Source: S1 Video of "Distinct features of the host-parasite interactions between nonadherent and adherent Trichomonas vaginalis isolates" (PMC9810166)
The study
The authors compare two isolates of the human parasite Trichomonas vaginalis, T1 (classed as nonadherent) and TH17 (classed as adherent), looking at shape, movement and interaction with human vaginal epithelial cells.

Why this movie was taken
It is part of the basic description of the two isolates; a companion movie shows TH17 in a flask. According to the caption, it films T1 trophozoites in a T25 culture flask, with no treatment mentioned. It is a single greyscale transmitted-light view; no fluorescent marker is stated. One frame was taken every 30 s over 1 h. The printed counter runs from 0 to 3599, which fits seconds, though no unit is printed. No scale is given. Identification rests on file order and duration. The caption mentions only parasites, so the larger objects at the lower left are unexplained; other movies in the paper include human vaginal epithelial cells, so a file mix-up cannot be excluded.

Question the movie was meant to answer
What shape do T1 trophozoites have, and how do they move, over one hour?

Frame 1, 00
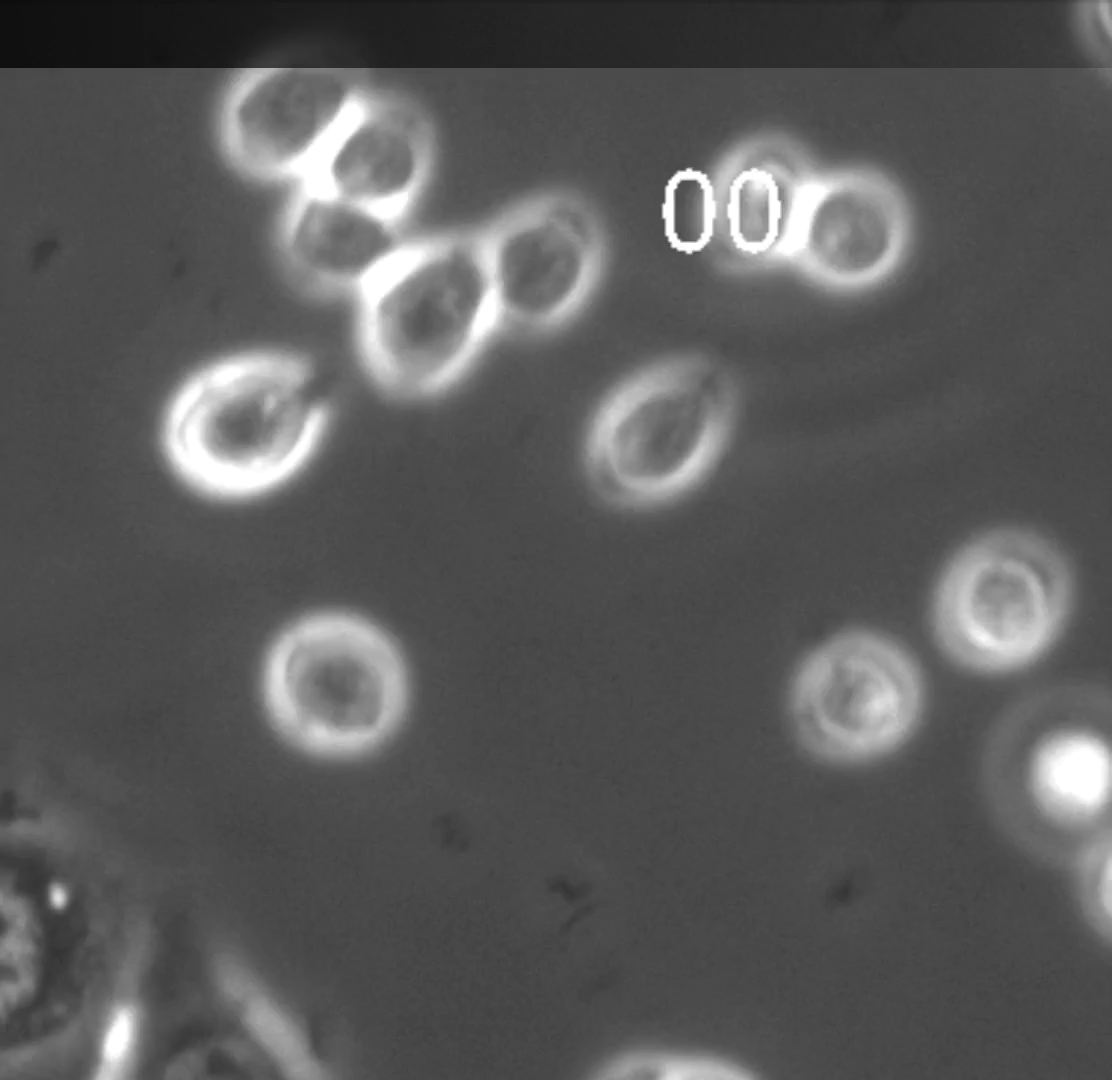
Trichomonas vaginalis T1 trophozoites are resting or swimming as compact, rounded to ovoid cells, the free-living form expected of an isolate classed as nonadherent. From other work, each trophozoite carries four anterior flagella plus a recurrent one along an undulating membrane, which drive swimming, and a microtubule rod, the axostyle, that stiffens the body. Adherent isolates such as TH17 can instead flatten into amoeboid cells that crawl on actin, whereas most T1 cells stay oval flagellates (PMC10434240), so shape and movement over the hour test that difference. Frames 30 s apart can reveal displacement, turning and regrouping, but not flagellar beats.

At the start, five trophozoites touch in a chain-like cluster and two form a pair, while others are alone; one frame cannot tell adhesion from chance contact. Their thick phase halos indicate tall, unspread bodies, and none shows a broad lamella. One single cell has a gap in its bright rim facing the cluster, possibly its flagellar pole, though no flagella are resolved. A blurred bright cell at the right edge probably lies out of the focal plane.

The larger, flatter cell at lower left contains a round, mottled body that looks like a large nucleus, which suggests a spread host cell, perhaps vaginal epithelium, rather than a flattened parasite. The bright strand beside it, and the tapering process next to that, are probably thick edges of spread cells, not separate cells. Similar nucleated spread cells appear in the companion TH17 flask movie, although neither caption mentions them. Nothing yet shows parasites attacking them.

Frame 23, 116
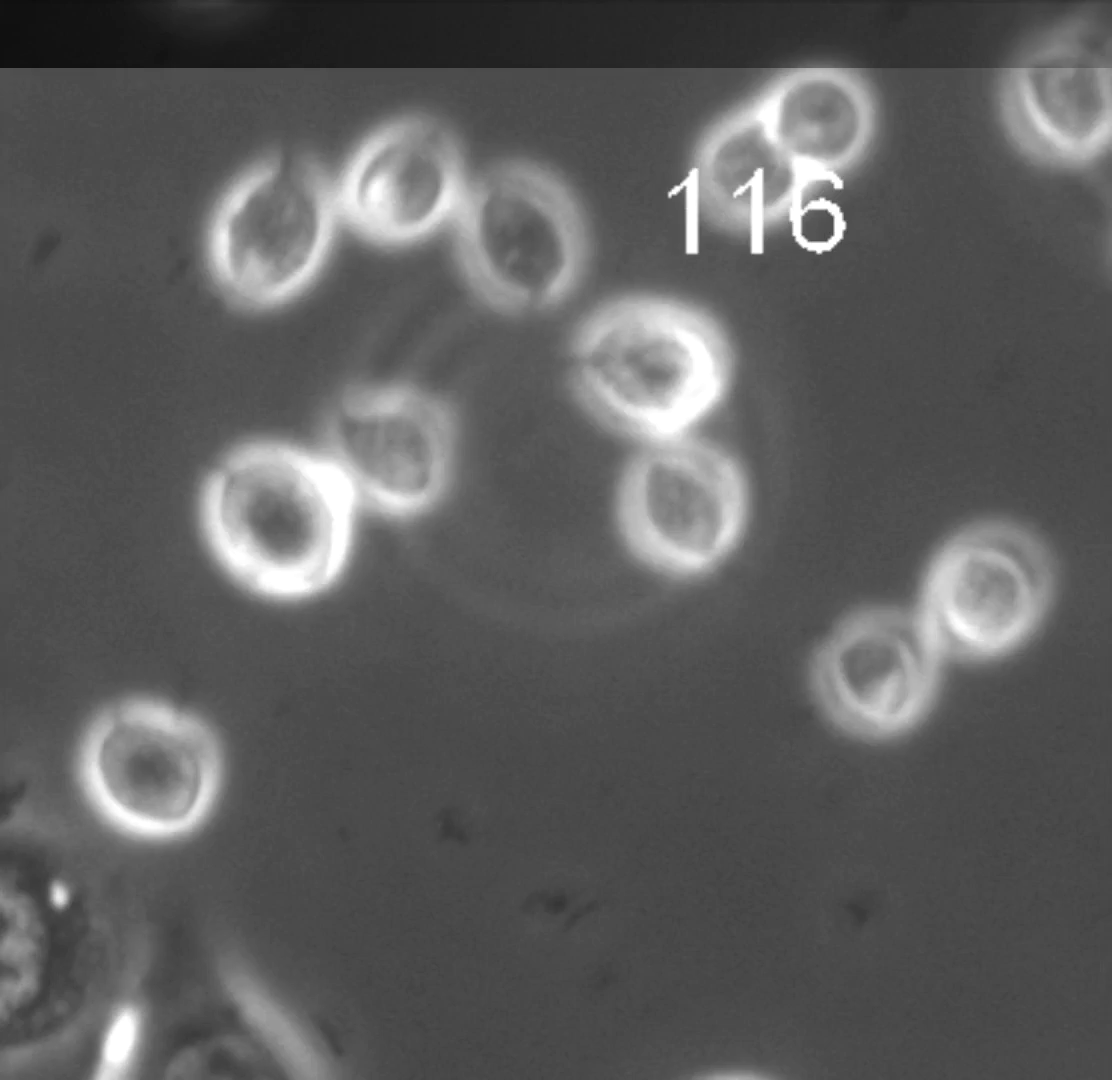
T1 trophozoites are shuffling and turning near the flask floor, making and breaking contacts without spreading. In about two minutes, if the counter is in seconds, the five-cell chain comes apart. Its large bright member keeps one neighbour for a while, then moves to a formerly lone ovoid cell. Another member joins the single cell beside the cluster, and the other three form a looser row. This exchange argues against firm aggregation, although the pair beside the counter stays together while reorienting, so some contacts may be stickier.

Cells move in different directions while the spread cells stay fixed, so stage drift or uniform flow cannot explain it; flagellar beating probably does. Rim gaps appear on several cells and change direction, consistent with turning flagellar poles. Net travel is at most one or two body lengths, but the blurred cell at the edge has gone and faint diffraction rings come and go, suggesting faster swimmers above. One trophozoite has approached the host-like cells without touching them.

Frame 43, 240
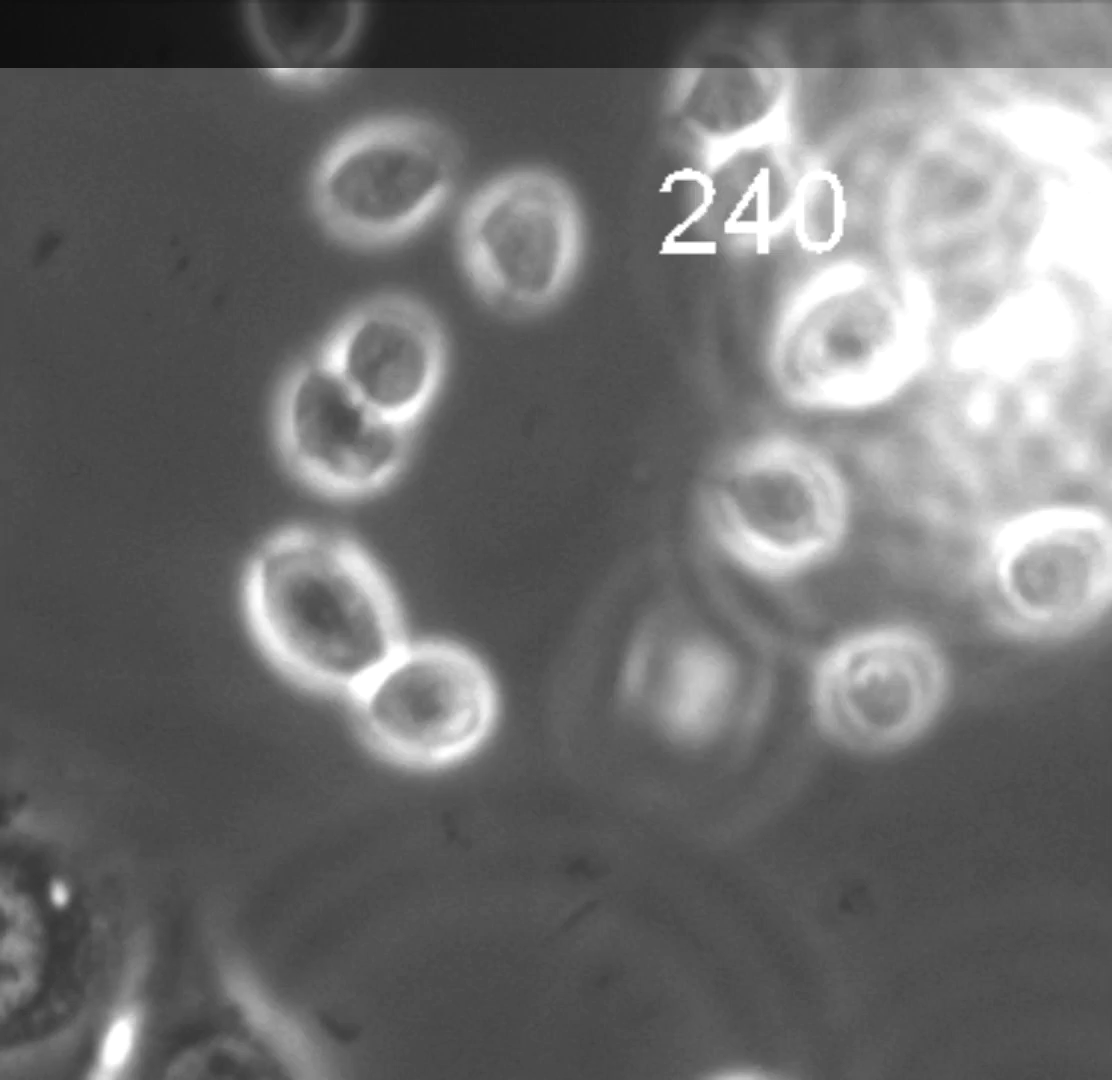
The T1 trophozoites keep swapping neighbours as compact, unspread cells, while a thick mass arrives in the upper right between clocks 178 and 240. Cells beside it stay sharp and move little, so it probably drifts above the floor rather than forming from them. Rounded outlines within it suggest a floating clump of trophozoites, but detached host cells or debris remain possible. If it is a clump, T1 can cohere more firmly than the contact swapping suggested.

On the floor, the large bright trophozoite leaves its partner, rejoins it by clock 178, then parts again and ends beside the mass. Bright bridges at contacts are probably overlapping phase halos, not proof of tethers. The pair beside the counter persists through repeated turning, favouring real stickiness or incomplete division, though no cleavage is seen.

The trophozoite nearest the host-like cells moves away and joins another parasite; the host-like cells show no visible change, so this approach did not lead to attachment.

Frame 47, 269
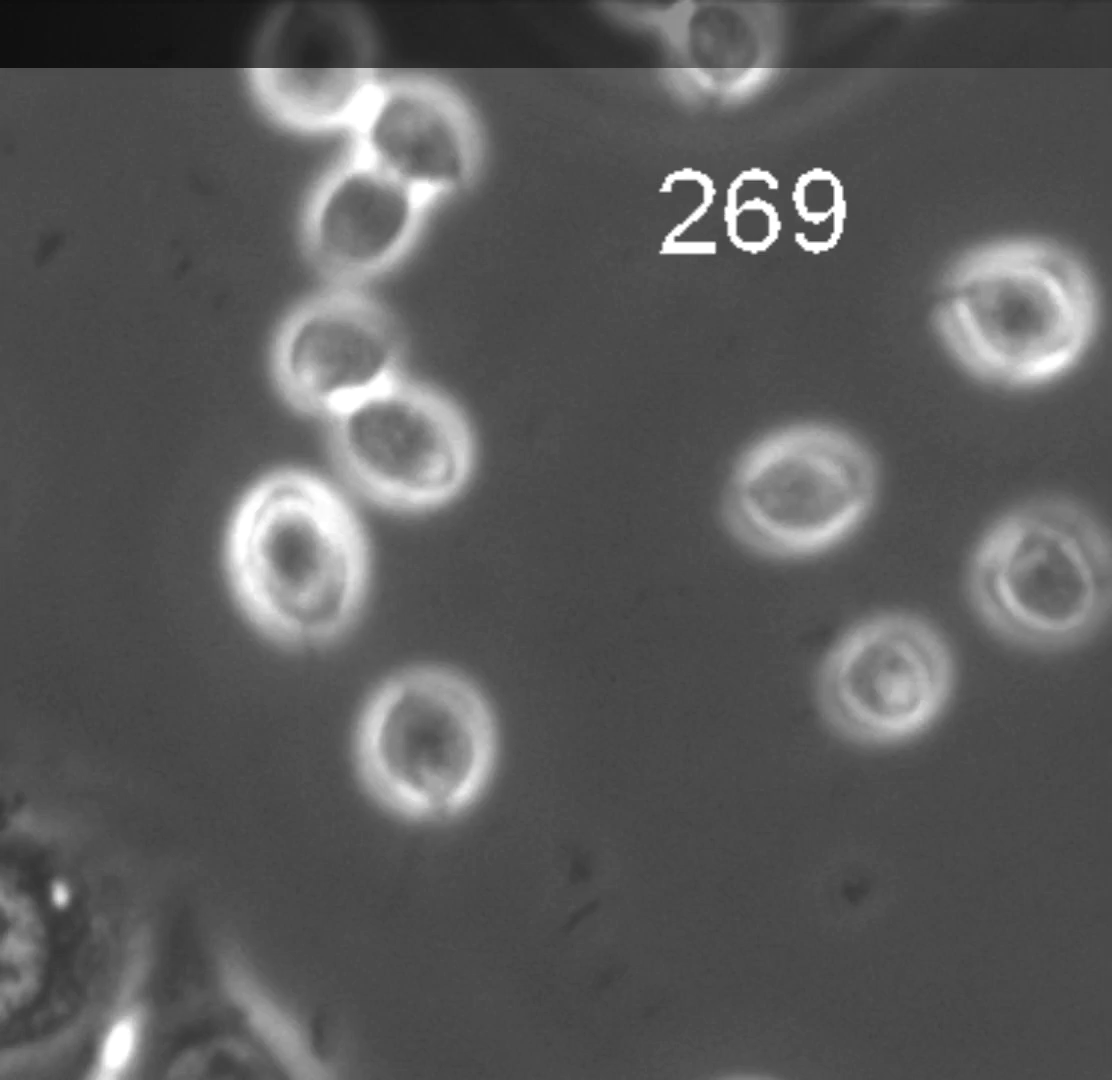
The T1 trophozoites beneath the floating mass are left as separate, compact cells when it clears the field within one 29-count interval. Four sharp cells lay along or beside it, and four remain there, so it neither visibly swept up nor deposited parasites. Three barely move; the fourth, probably the large bright cell, ends about one body length away. This supports a mass suspended above the floor, though its identity stays open and its quick exit looks more like drift than crawling.

On the other side, contact swapping continues. The large ovoid cell and its neighbour lose their bright junction and separate, while three trophozoites above come together and an overlapping pair probably rotates without parting. One member of the pair beside the counter now lies at the upper edge, so its persistence can no longer be judged. The blurred cell has also gone, as expected of a swimmer above the floor. No trophozoite spreads, and the host-like cells look unchanged.

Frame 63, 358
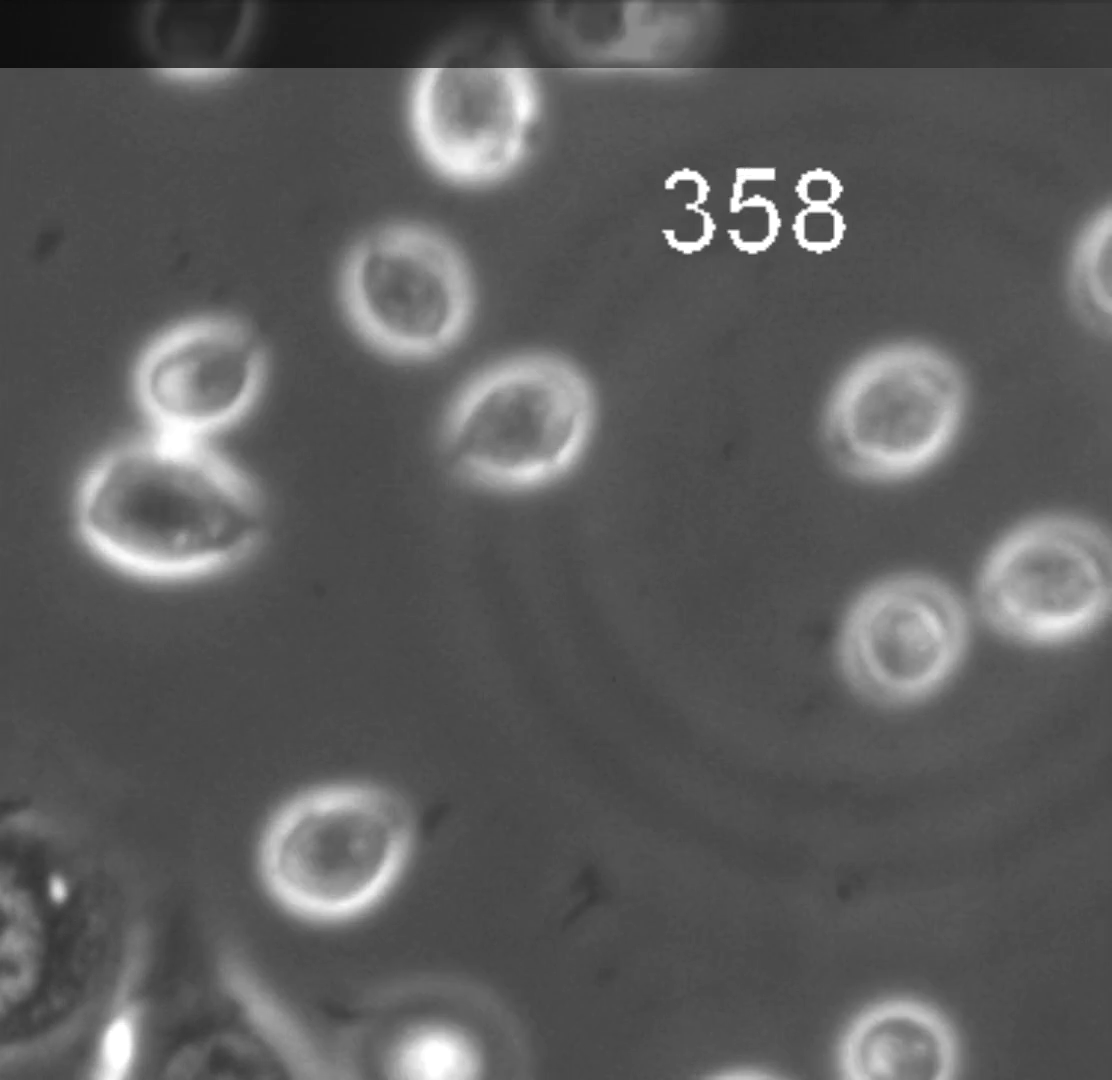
The T1 trophozoites disperse and re-pair near the floor while staying compact, so their contacts look mostly temporary. The two overlapping cells in the chain part within the first interval, correcting my impression that they were holding together, and the three above them spread out. One former member then approaches the large ovoid trophozoite and meets it by clock 358. That ovoid is now tapered at one end, perhaps from turning its pointed pole into view; it extends no crawling front.

The lone trophozoite creeps about one body length toward the host-like cells without touching them. This is slow for a free swimmer, so drag or weak adhesion near the plastic may restrain it, though still frames cannot show flagellar effort. Brief, defocused bright spheres suggest other rounded cells passing overhead. A joined pair remains at the upper edge, possibly the earlier durable pair, so some contacts may last longer. The host-like cells look unchanged.

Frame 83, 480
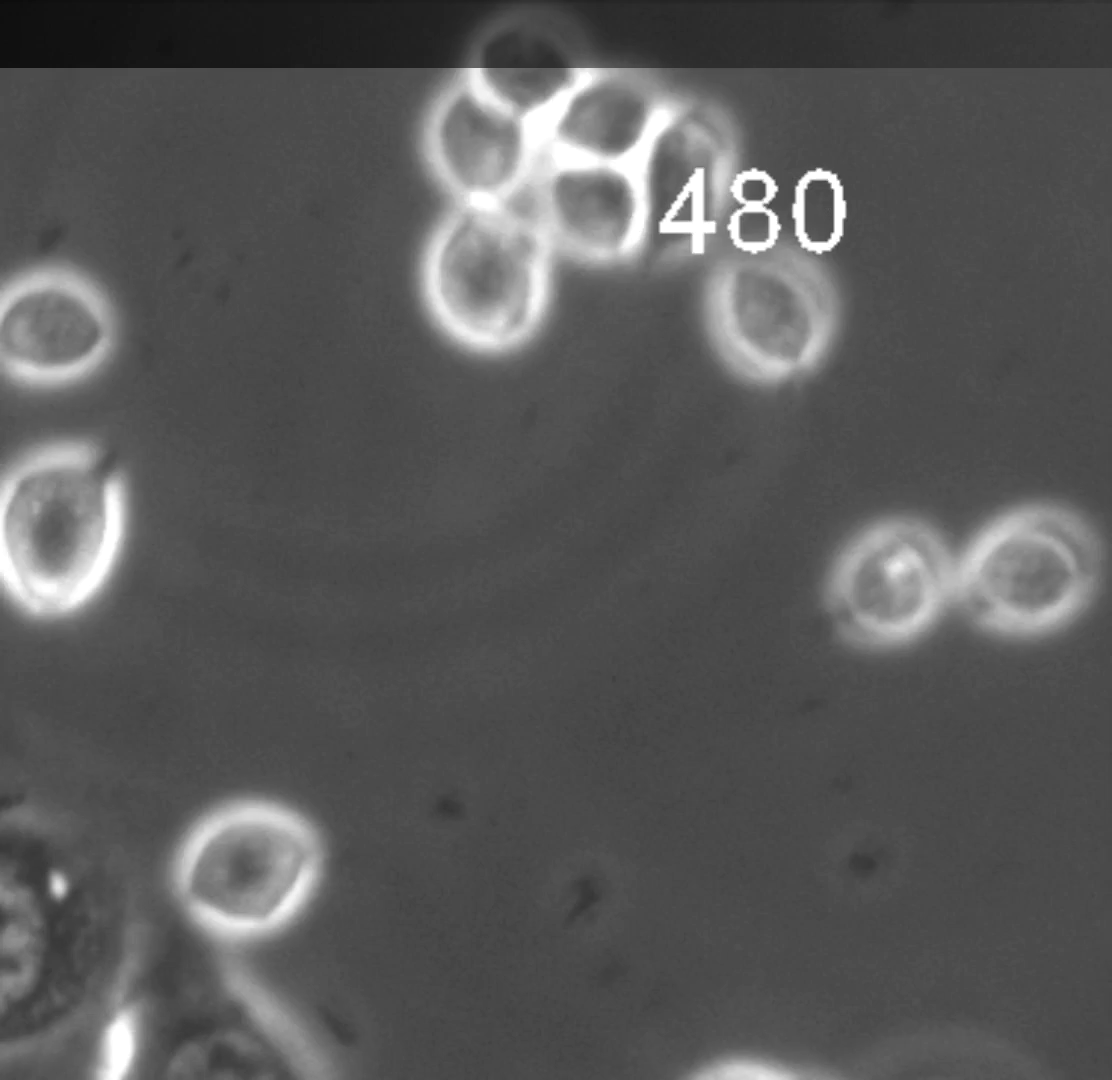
T1 trophozoites gather into a compact clump of about six cells, with a seventh just beside it, weakening my view that their contacts are mostly pairwise and brief. By clock 388 three scattered cells have linked into a row; by 449 at least six form a branching chain, and by 480 they pack side by side. Some recruits probably came in from beyond the upper edge, but identities are uncertain across the 388-449 jump. Flagella-driven encounters plus some surface stickiness could build this, and in other work clumping is stronger in adherent isolates, so whether it lasts matters. It also makes the earlier floating mass more plausibly a trophozoite clump.

Elsewhere, the large ovoid cell and its partner press close, then part, and two cells on the opposite side come into contact. The lone trophozoite reaches the elongated host-like process by 449, with a bright junction, yet has moved clear by 480: contact without attachment or spreading. The host-like cells look unchanged.

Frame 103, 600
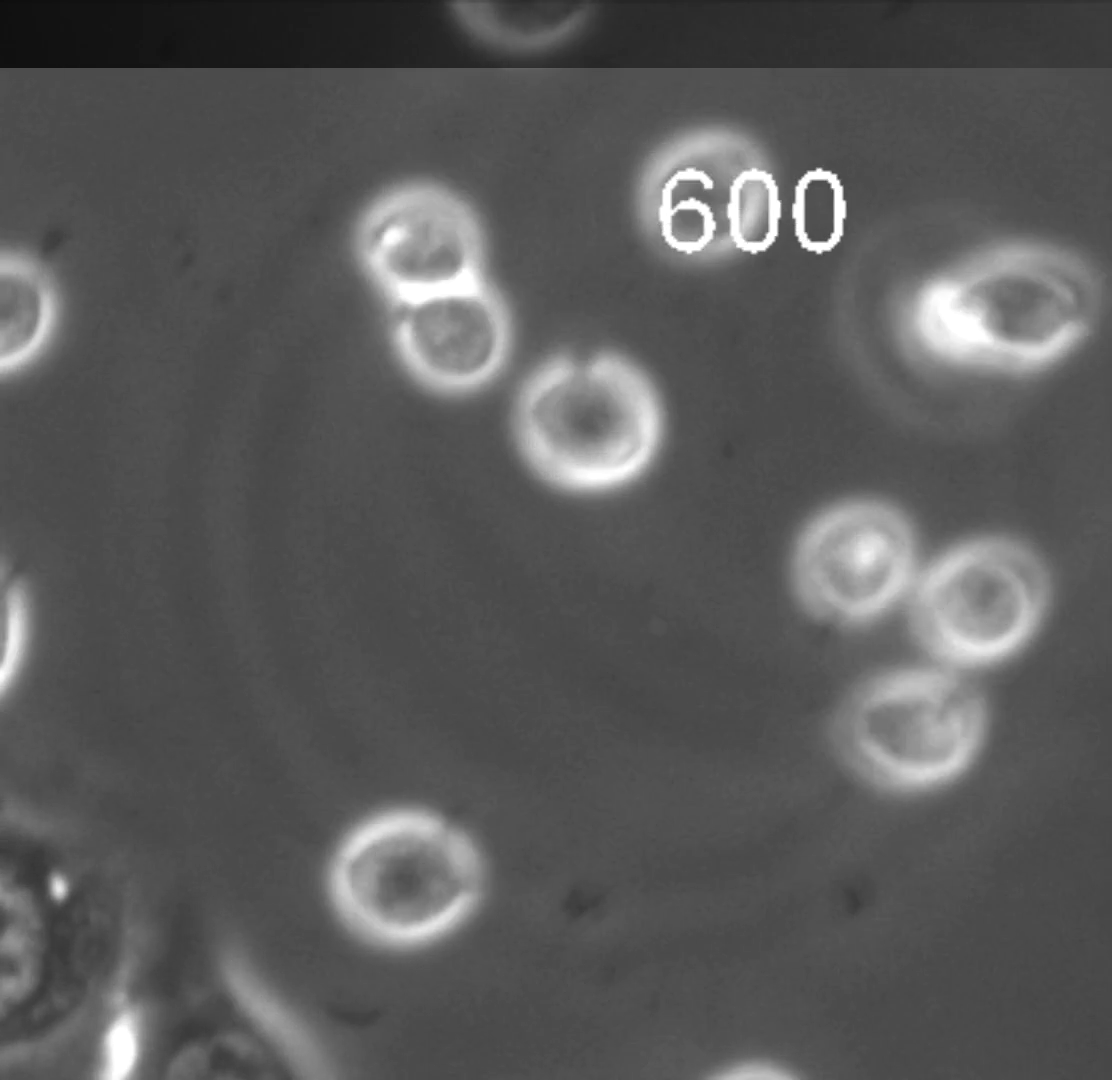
The T1 clump proves short-lived: it divides into two rows of three by clock 507, and by 538 the lower row has broken up, leaving its large member alone. Contacts among these trophozoites are therefore weak enough to release within about a minute, probably under the pull of their own flagella, so my shift toward firmer clumping now looks too strong. Stickiness is uneven, though. One pair, probably from the upper row, holds from 570 to 600 with a bright seam.

A third trophozoite, perhaps from the broken row, joins the pair on the opposite side by 538, then appears to swing around it, changing neighbours by 600. That looks more like sliding or rolling contact than locked adhesion. Blurred cells appearing for single frames fit faster swimmers above the floor.

The lone trophozoite moves about one body length farther from the host-like process, so its touch left no lasting attachment. The isolated large cell's rim gap turns from side to top, suggesting reorientation, and no trophozoite flattens.

